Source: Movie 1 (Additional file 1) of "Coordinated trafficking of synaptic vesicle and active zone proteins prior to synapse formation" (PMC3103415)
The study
The authors film fluorescently tagged presynaptic proteins in axons of cultured rat visual cortex neurons (7 to 8 days in vitro) before synapses form. They follow two kinds of carrier: piccolo-bassoon transport vesicles (PTVs, active zone proteins) and synaptic vesicle protein transport vesicles (STVs).

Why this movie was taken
It is the example of both carriers imaged in the same axon. Neurons were co-transfected with GFP-bassoon (marks PTVs) and synaptophysin fused to a red protein (marks STVs; mCherry or mRFP, not stated which for this movie). Four panels, top to bottom: bassoon (grey), synaptophysin (grey), transmitted light, and the overlay of all three (bassoon green, synaptophysin red, overlap yellow). The yellow boxes in the overlay mark areas chosen by the authors. Confocal, 40x objective, 25°C, channels collected one after the other; one frame every 10 s, 45 frames, clock at bottom left (0 to 440 s). No scale bar visible in the frames.

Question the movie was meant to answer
How do the puncta of each marker behave over time along one axon, and what relation, if any, is there between the two?

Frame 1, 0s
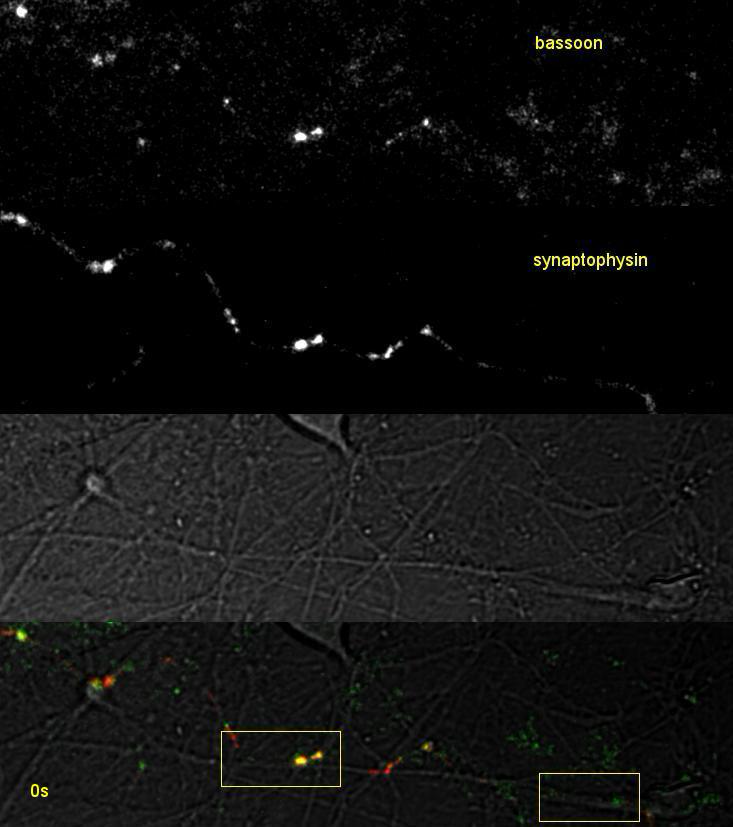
A young cortical axon is carrying the parts of future presynaptic terminals before synapses have formed, and its two cargoes are tagged here. Bassoon, a large scaffold protein of the active zone, travels on PTVs; synaptophysin, a membrane protein of synaptic vesicles, travels on STVs. In other work, both carriers are moved along axonal microtubules by kinesins and dynein, in runs broken by long pauses, and pausing sites can become synapses. The experiment asks whether the two carriers travel and stop independently or in some coordinated way.

At this moment the axon holds its cargo unevenly. Synaptophysin faintly outlines one winding axon through a mesh of mostly unlabelled neurites, and gathers in a few bright clusters separated by dim stretches. Bassoon is confined to fewer spots, most of them on or beside those clusters. The two match best in the bright pair inside the left box, where both markers have nearly the same shape. Just beyond it, a synaptophysin-rich cluster carries little bassoon, so the association is partial. The right box holds only faint signal. The diffuse bassoon-channel haze off the axon is probably background, not carriers.

Overlap at this resolution shows proximity, not a shared vesicle, and one frame cannot separate paused from moving carriers.

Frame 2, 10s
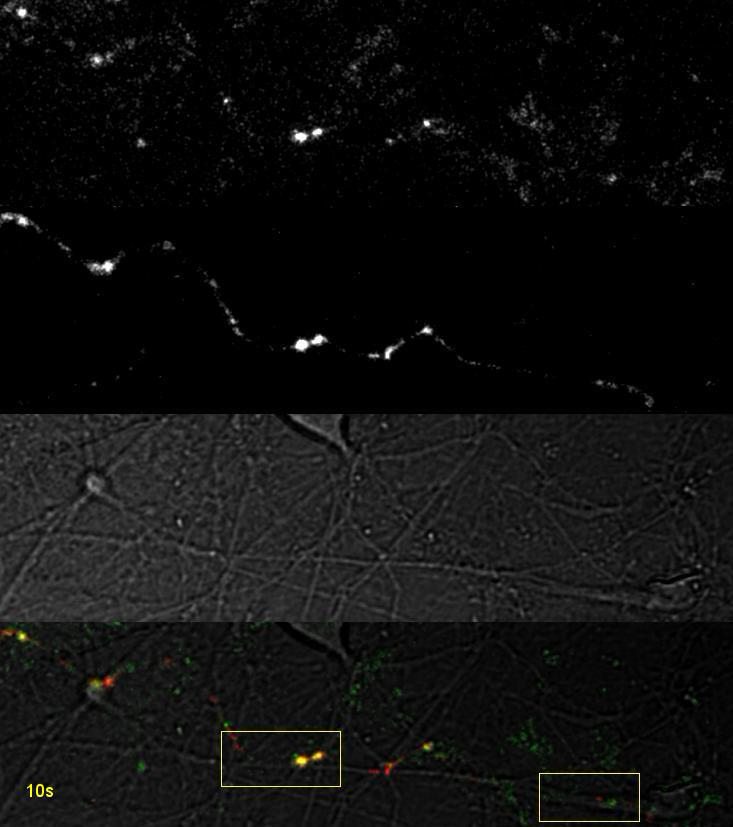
Over these 10 s the axon holds most of its large deposits in place while fainter synaptophysin material shifts between them. The matched pair in the left box keeps both its position and its bassoon-synaptophysin overlap, so these carriers are probably paused together, though one interval cannot show how stable that is.

Synaptophysin is more changeable in the dim stretches. The signal on the winding segment before the left box is now spread along the axon, and faint signal extends between the synaptophysin-rich cluster and its neighbour. Small STVs leaving or passing through would do this, but at 10 s spacing I cannot follow individual ones.

In the right box, a compact synaptophysin spot now stands out beside a weak bassoon spot, which sits slightly closer to the left box than before. Synaptophysin dims just beyond the box, so an STV may have come from there. The bassoon shift is small, and joint movement is not yet established.

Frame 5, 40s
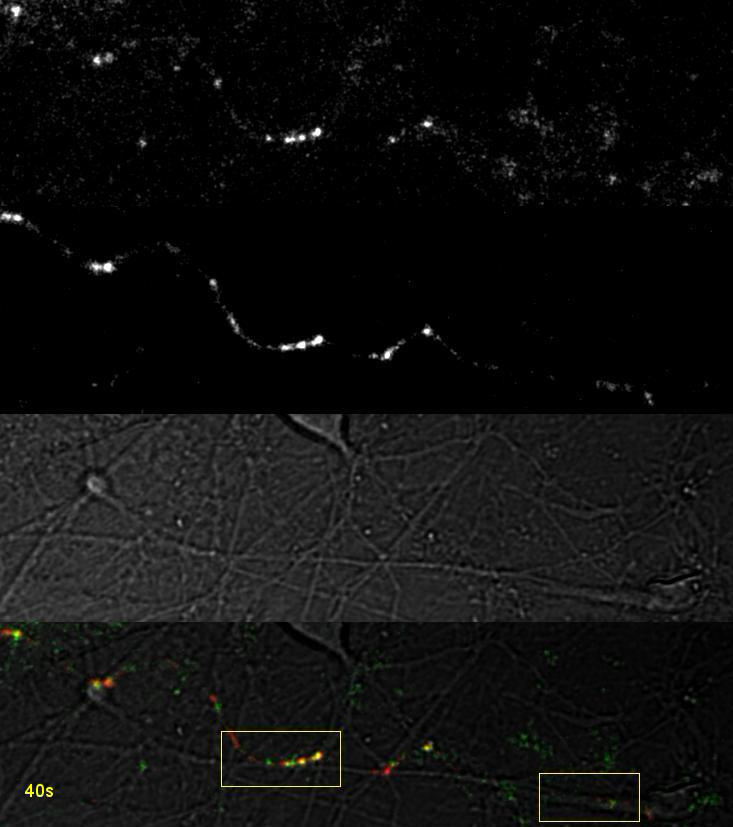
The axon is now dispersing part of a mixed cargo deposit, and bassoon and synaptophysin redistribute together. In the left box, the carrier cluster nearer the winding segment first lengthens toward that segment, then separates into two; its neighbour holds its place. Both markers show the resulting row of three puncta, so PTV and STV material is shifting along the same path at about the same time. That favours coordinated movement over chance overlap. Probably several carriers packed below the resolution limit are being pulled apart by microtubule motors, though fission of one carrier would look similar. My earlier reading of this pair as paused together now holds only for the stationary member.

Coupling is incomplete: a fourth bassoon spot leads the row, with only weak synaptophysin there. On the winding segment, a bassoon punctum stays put until about 30 s, then moves away from the box and ends beside a brightened synaptophysin spot. In the right box, bassoon barely moves while synaptophysin becomes diffuse, so joint movement there remains unsupported.

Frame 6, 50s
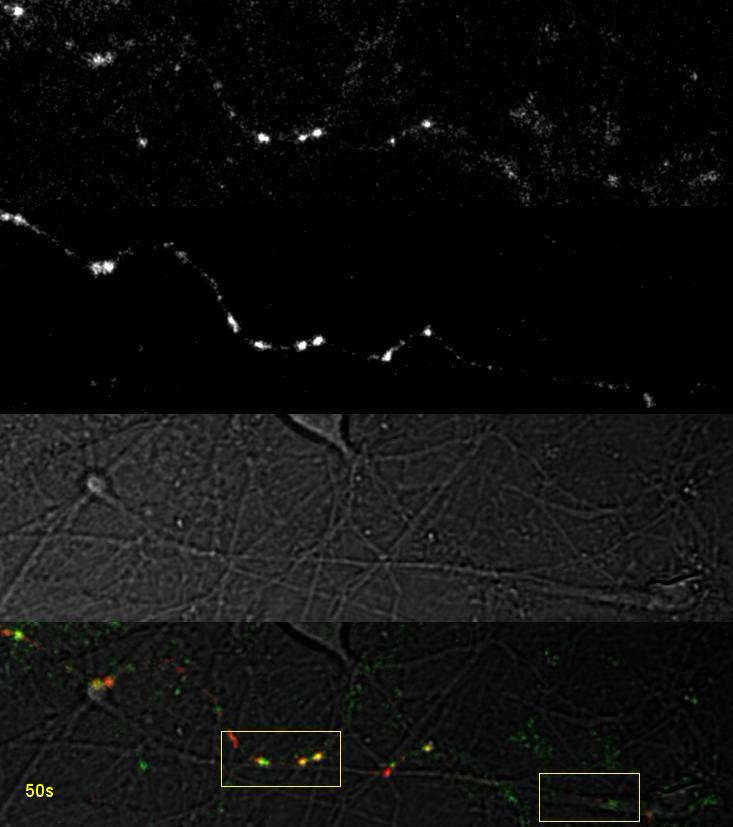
The axon is now moving one mixed cargo packet away from the deposit while two neighbours stay paused. In the left box, the punctum nearest the winding segment shifts further toward it in both channels. Its gap from the middle punctum more than doubles in 10 s, while the other two hold their places and their overlap. This strengthens the case for coordinated transport: PTV and STV material probably travels together, linked or drawn by motors along the same track.

The leading bassoon spot is no longer separate, and one brighter, elongated bassoon spot lies near its former position. The trailing packet probably caught up with it, although merging and close crowding look the same here. The slight bassoon-synaptophysin offset could come from sequential imaging of a moving carrier.

On the winding segment, the adjacent bassoon and synaptophysin spots both fade, while a synaptophysin cluster nearer the box brightens with little bassoon. STV material can therefore accumulate without a matching PTV deposit. The right box still shows no joint movement.

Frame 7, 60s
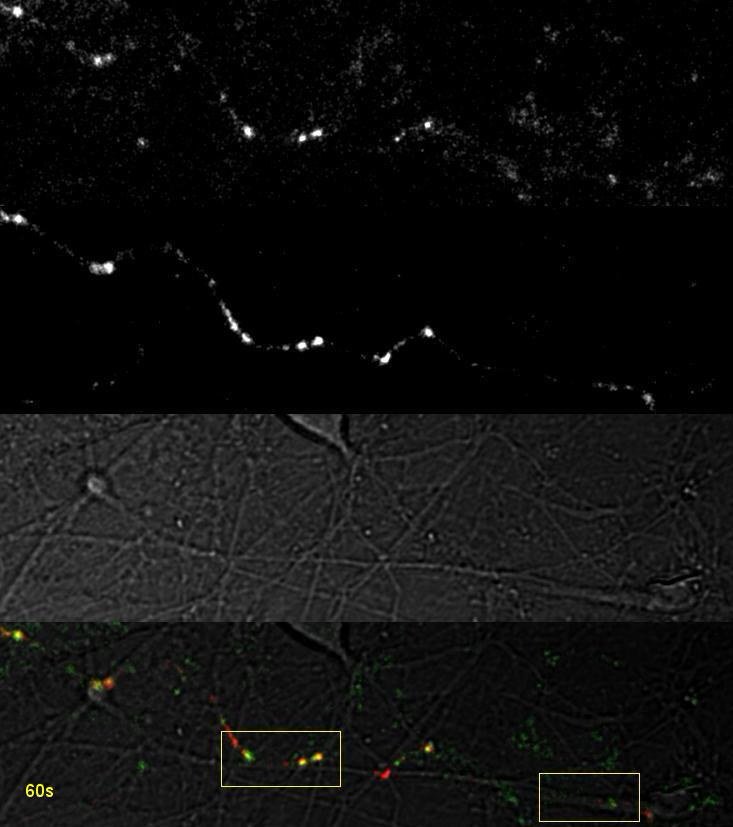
The axon carries the mixed packet on for a second interval in the same direction. It has now rounded the bend in the left box and reached the foot of the winding segment, and bassoon and synaptophysin make nearly the same shift. Two matched steps in a row, with the two neighbours still parked, make independent movement of PTVs and STVs unlikely here. A physical link or a shared motor-driven run along the same microtubules would both explain it.

The packet now lies against the synaptophysin cluster that had built up just ahead of it. That cluster has lengthened into a beaded streak up the winding segment, with only faint bassoon, so it probably holds several STVs spreading along the axon, not one carrier.

Coupling still varies by site. Beyond the left box, a small bassoon spot edges away from the synaptophysin-rich cluster, which does not follow, though the shift is slight. The right box again shows no joint movement.

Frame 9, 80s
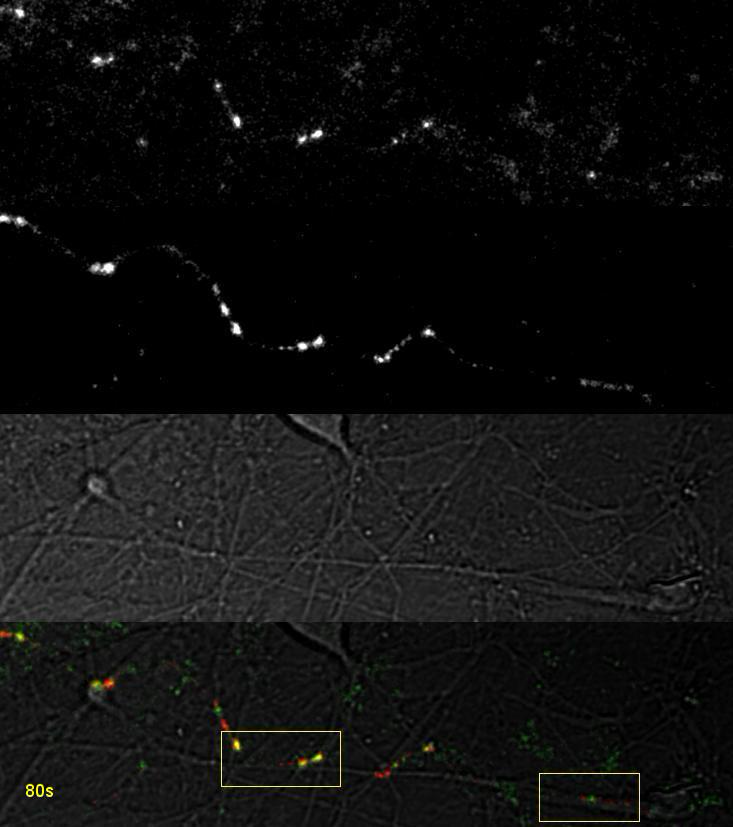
The axon lets the mixed packet finish its run and stop. Bassoon and synaptophysin move a short step further up the winding segment by 70 s, then hold the same place, still overlapping, at 80 s. Starting, moving and now pausing together fits PTV and STV material that is linked or under shared motor control. The STV streak ahead resolves into separate puncta that also halt. The middle one carries little bassoon, so not every STV here has a PTV partner. A second bassoon spot pauses just beside the leading punctum.

The right box now offers its first sign of coordinated movement. After 70 s its bassoon punctum jumps toward the left box, while synaptophysin extends the same way and the cluster just outside dims. Bassoon lies inside that synaptophysin streak, but carrier movement during scanning could smear it, so pairing is only probable.

Beyond the left box, the synaptophysin-rich cluster breaks into beads toward its neighbour, probably small STVs dispersing, without an equivalent bassoon shift.

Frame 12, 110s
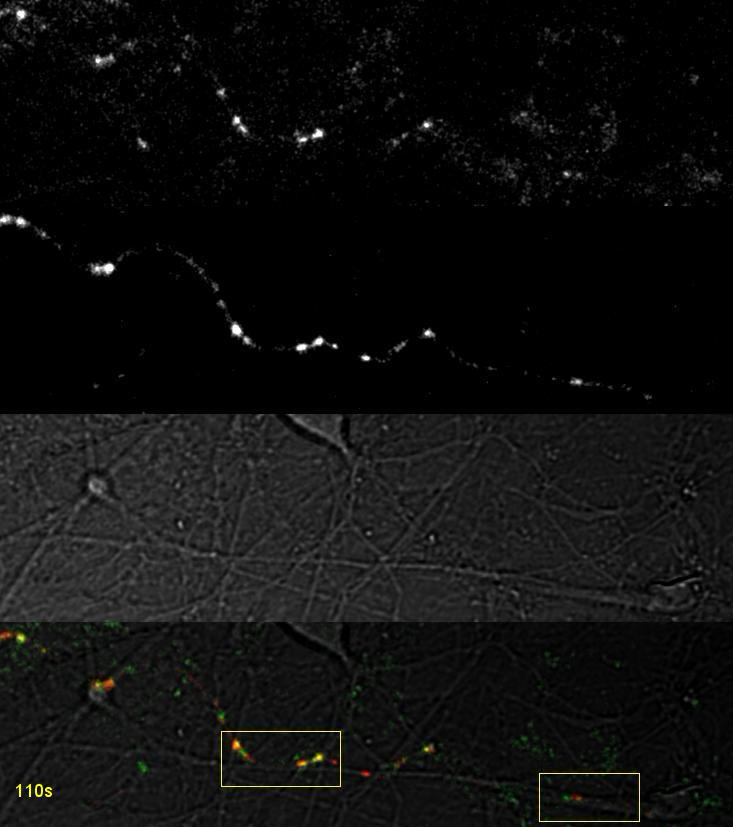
The axon reverses the mixed packet's advance, pulling part of it back in both channels. At the foot of the winding segment, the packet holds place with its bassoon and synaptophysin overlapping, while the STV punctum ahead closes up to it by 100 s. At 110 s a smaller punctum carrying both markers emerges on the opposite side, toward the parked pair. Probably opposing motors, kinesin and dynein, are acting on linked PTV and STV material, although the returning STV could also have passed through.

In the right box, bassoon advances toward the left box until 100 s, then steps partly back. Synaptophysin condenses from a streak into spots that shift the same way and ends compact beside it. Pairing is now better supported, and the remaining offset could come from sequential imaging.

Beyond the left box, the synaptophysin-rich cluster compacts and moves toward the parked pair without matching bassoon, and a small bassoon-poor synaptophysin spot appears between them. STVs can therefore still travel without a detectable PTV.

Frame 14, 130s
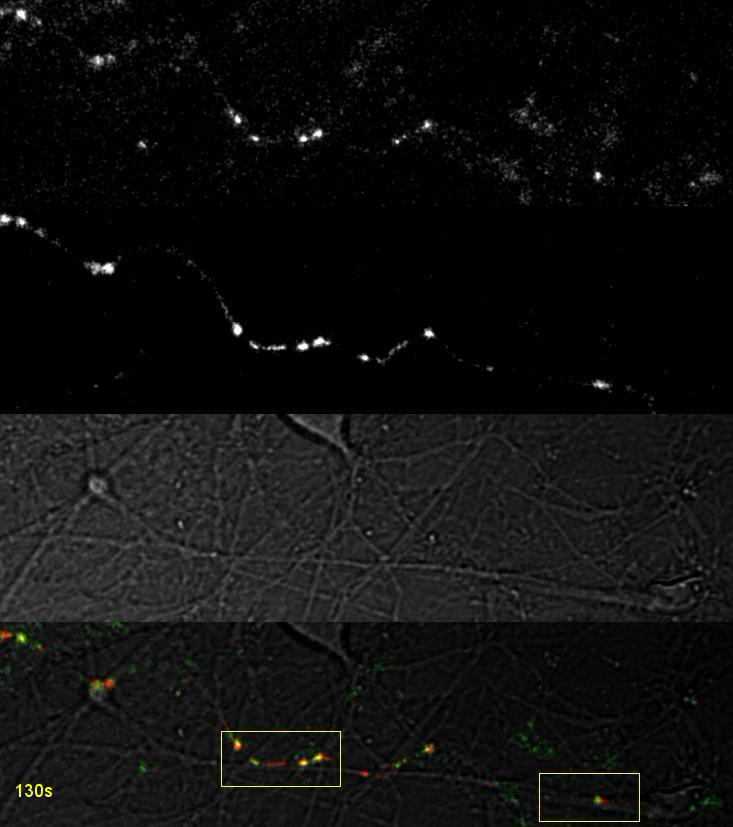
The axon now drives the right-box cargo back the way it came, and this is the clearest paired run there so far. Bassoon and synaptophysin both step away from the left box by 120 s and go further by 130 s, ending almost superimposed. Synaptophysin stretches ahead of bassoon at 120 s and then compacts, so the carriers are probably linked loosely or drawn by the same motors. Two matched steps after the earlier advance make a chance encounter unlikely.

In the left box, the smaller punctum separates from the main packet by 120 s, carrying both markers, which supports splitting. By 130 s its bassoon has paused while synaptophysin streams toward the parked pair, so some STVs probably leave or pass it without PTV material. From further along the winding segment, a bassoon spot closes on the main packet, and both markers end compacted there.

The bassoon-poor synaptophysin spot appears to join the parked pair, whose bassoon stays put.

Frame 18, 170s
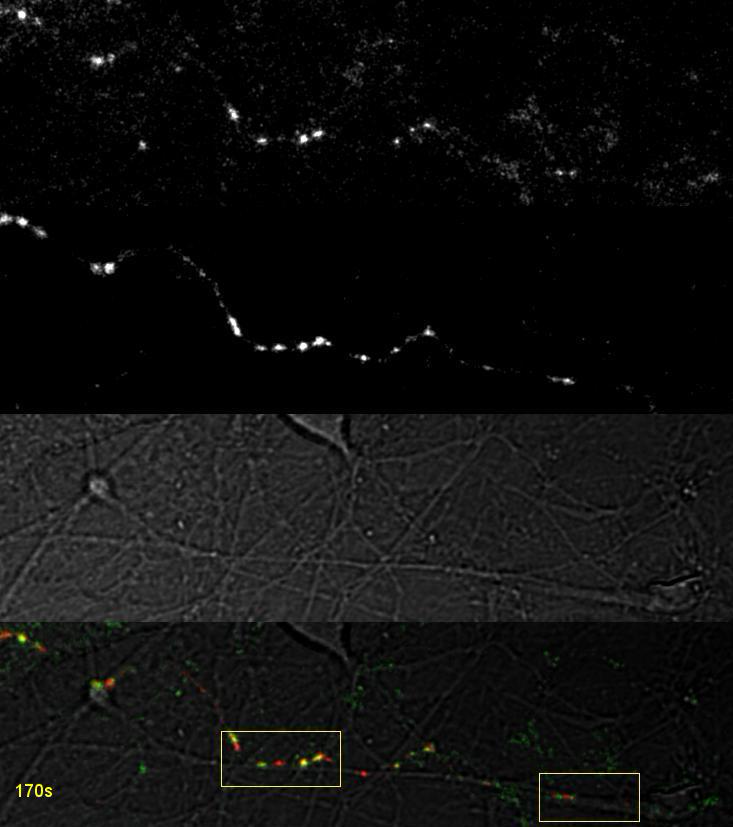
The axon reverses the right-box cargo again, and PTV and STV material turns round together. Bassoon and synaptophysin barely shift by 140 s, still superimposed, then both run toward the left box by 150 s, with synaptophysin slightly ahead, and coincide again at 160 s. Sharing a second reversal favours a physical link or common motor control over chance encounters. By 170 s bassoon has separated into two weaker spots while synaptophysin stretches along the same path, so this packet probably holds several carriers that are now spreading apart.

In the left box, the streaming synaptophysin condenses into two puncta. Only one keeps bassoon, so its neighbour is an STV deposit without a clearly detectable PTV. The parked pair stays put.

The main packet lengthens up the winding segment from 150 s. Its two close bassoon spots, the packet itself and the one that had closed on it, become one between their former places by 160 s. Synaptophysin lags at first but reaches as far forward by 170 s, still extending behind. The PTVs have probably merged or crowded together here, although the start of another run would look the same.

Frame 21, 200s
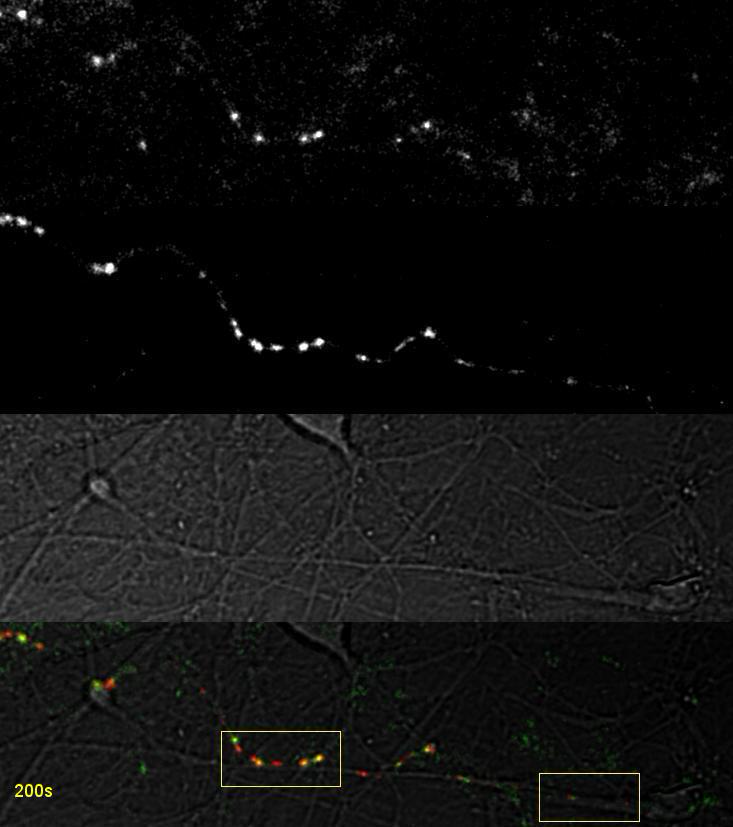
The axon now divides the right-box cargo: one part sets off on the longest run yet, out of the box and toward the left box, and the other parks. The travelling bassoon steps the same way in each of three intervals, and synaptophysin moves along the same stretch, spread as a streak at 180 and 190 s before a compact spot forms beside bassoon at 200 s. This favours PTV and STV material travelling together, probably under sustained drive from one motor type.

The part left in the box is mixed too. The second of the two bassoon spots seen at 170 s stays there, weak, and a synaptophysin spot lies against it at 180 s and again at 200 s. The packet has therefore probably split into two mixed sets of carriers, only one of which kept its motors engaged.

The main packet stays at the foot of the winding segment, its bassoon compact, so its lengthening was not the start of a run. Its synaptophysin thins by 200 s while the punctum next to it, already bassoon-positive, brightens and extends toward the packet. STVs probably shift between paused PTV sites here without moving the bassoon. The parked pair and the bassoon-poor STV punctum stay in place.

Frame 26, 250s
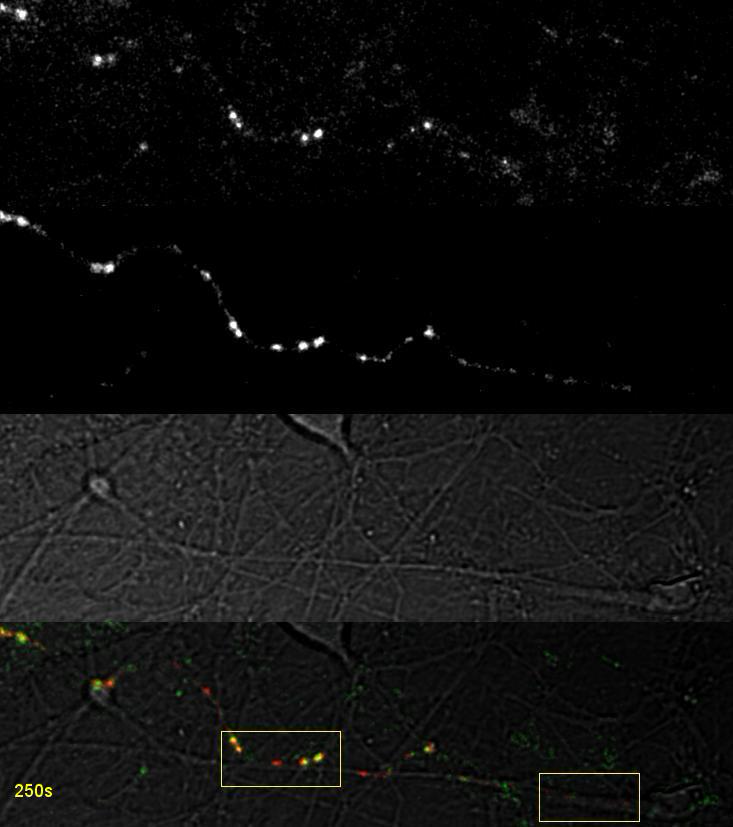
The axon now reunites the split cargo. The smaller bassoon-synaptophysin punctum, which had paused partway to the parked pair, returns to the main packet. Both channels begin to shift by 210 s and cover most of the distance by 220 s, when synaptophysin forms one continuous streak. Bassoon remains two close spots, so the carriers have probably regrouped side by side without fusing. PTV and STV material has thus separated and returned together, which supports shared motor control or a link. The parked pair and the bassoon-poor STV punctum hold their places.

The reunion is followed by an exception. By 230 s a bright synaptophysin punctum stands ahead on the winding segment, and by 250 s it has moved further away with no detectable bassoon. STVs probably left the packet on their own, although a faint STV spot already waiting further along may have contributed.

The cargo that ran out of the right box has stopped, and its two markers pause side by side until about 230 s before both weaken, with synaptophysin ending as a chain of weak beads. Sharing the pause as well as the run strengthens the pairing. The part left in the right box also stays parked with both markers, though its synaptophysin dips at 250 s.

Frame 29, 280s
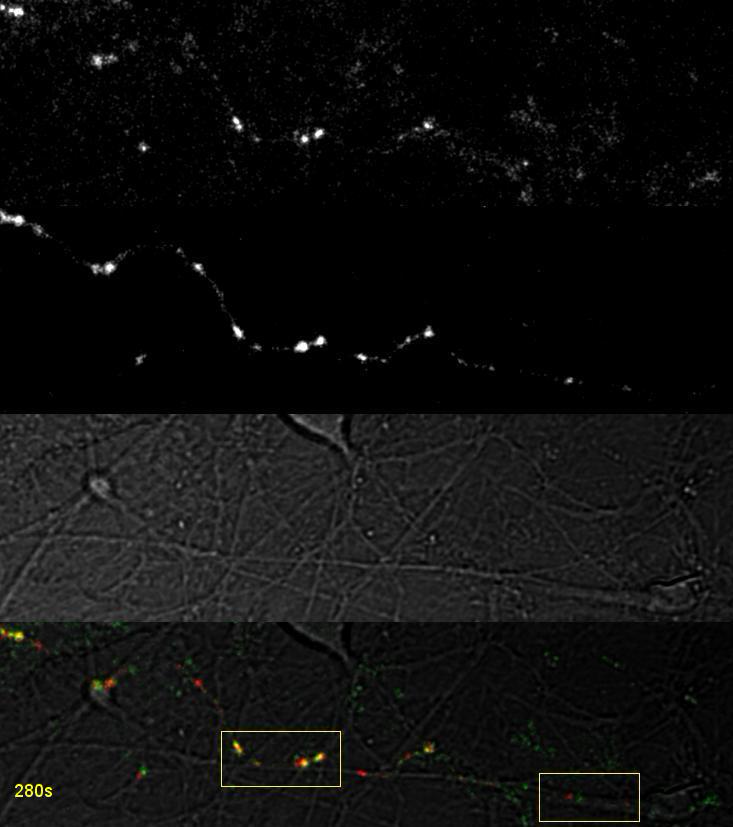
The axon now delivers STV material to PTVs that are already parked. In the left box, the bassoon-poor synaptophysin punctum leaves its pause site by 260 s as the nearer member of the parked pair brightens by more than a third. That member keeps the gain at 280 s, while its bassoon has not moved. Capture of STVs at a stable PTV site would explain this, although other small STVs may have contributed. Off this axon, scattered synaptophysin likewise gathers beside a stationary bassoon spot on another neurite.

The main packet again sheds a small mixed punctum toward the parked pair. Its bassoon shows weakly by 260 s, synaptophysin joins it by 270 s, and it pauses there at 280 s, so the reunited carriers had probably not fused.

On the winding segment, the STV punctum slips back toward the packet, pauses, then advances again without detectable bassoon. It therefore reverses without a visible PTV partner.

In the right box, the parked synaptophysin spot brightens again by 260 s without moving, while its weak bassoon partner shifts slightly away from the left box. The two stay close but no longer coincide, so their association there is probably loose.

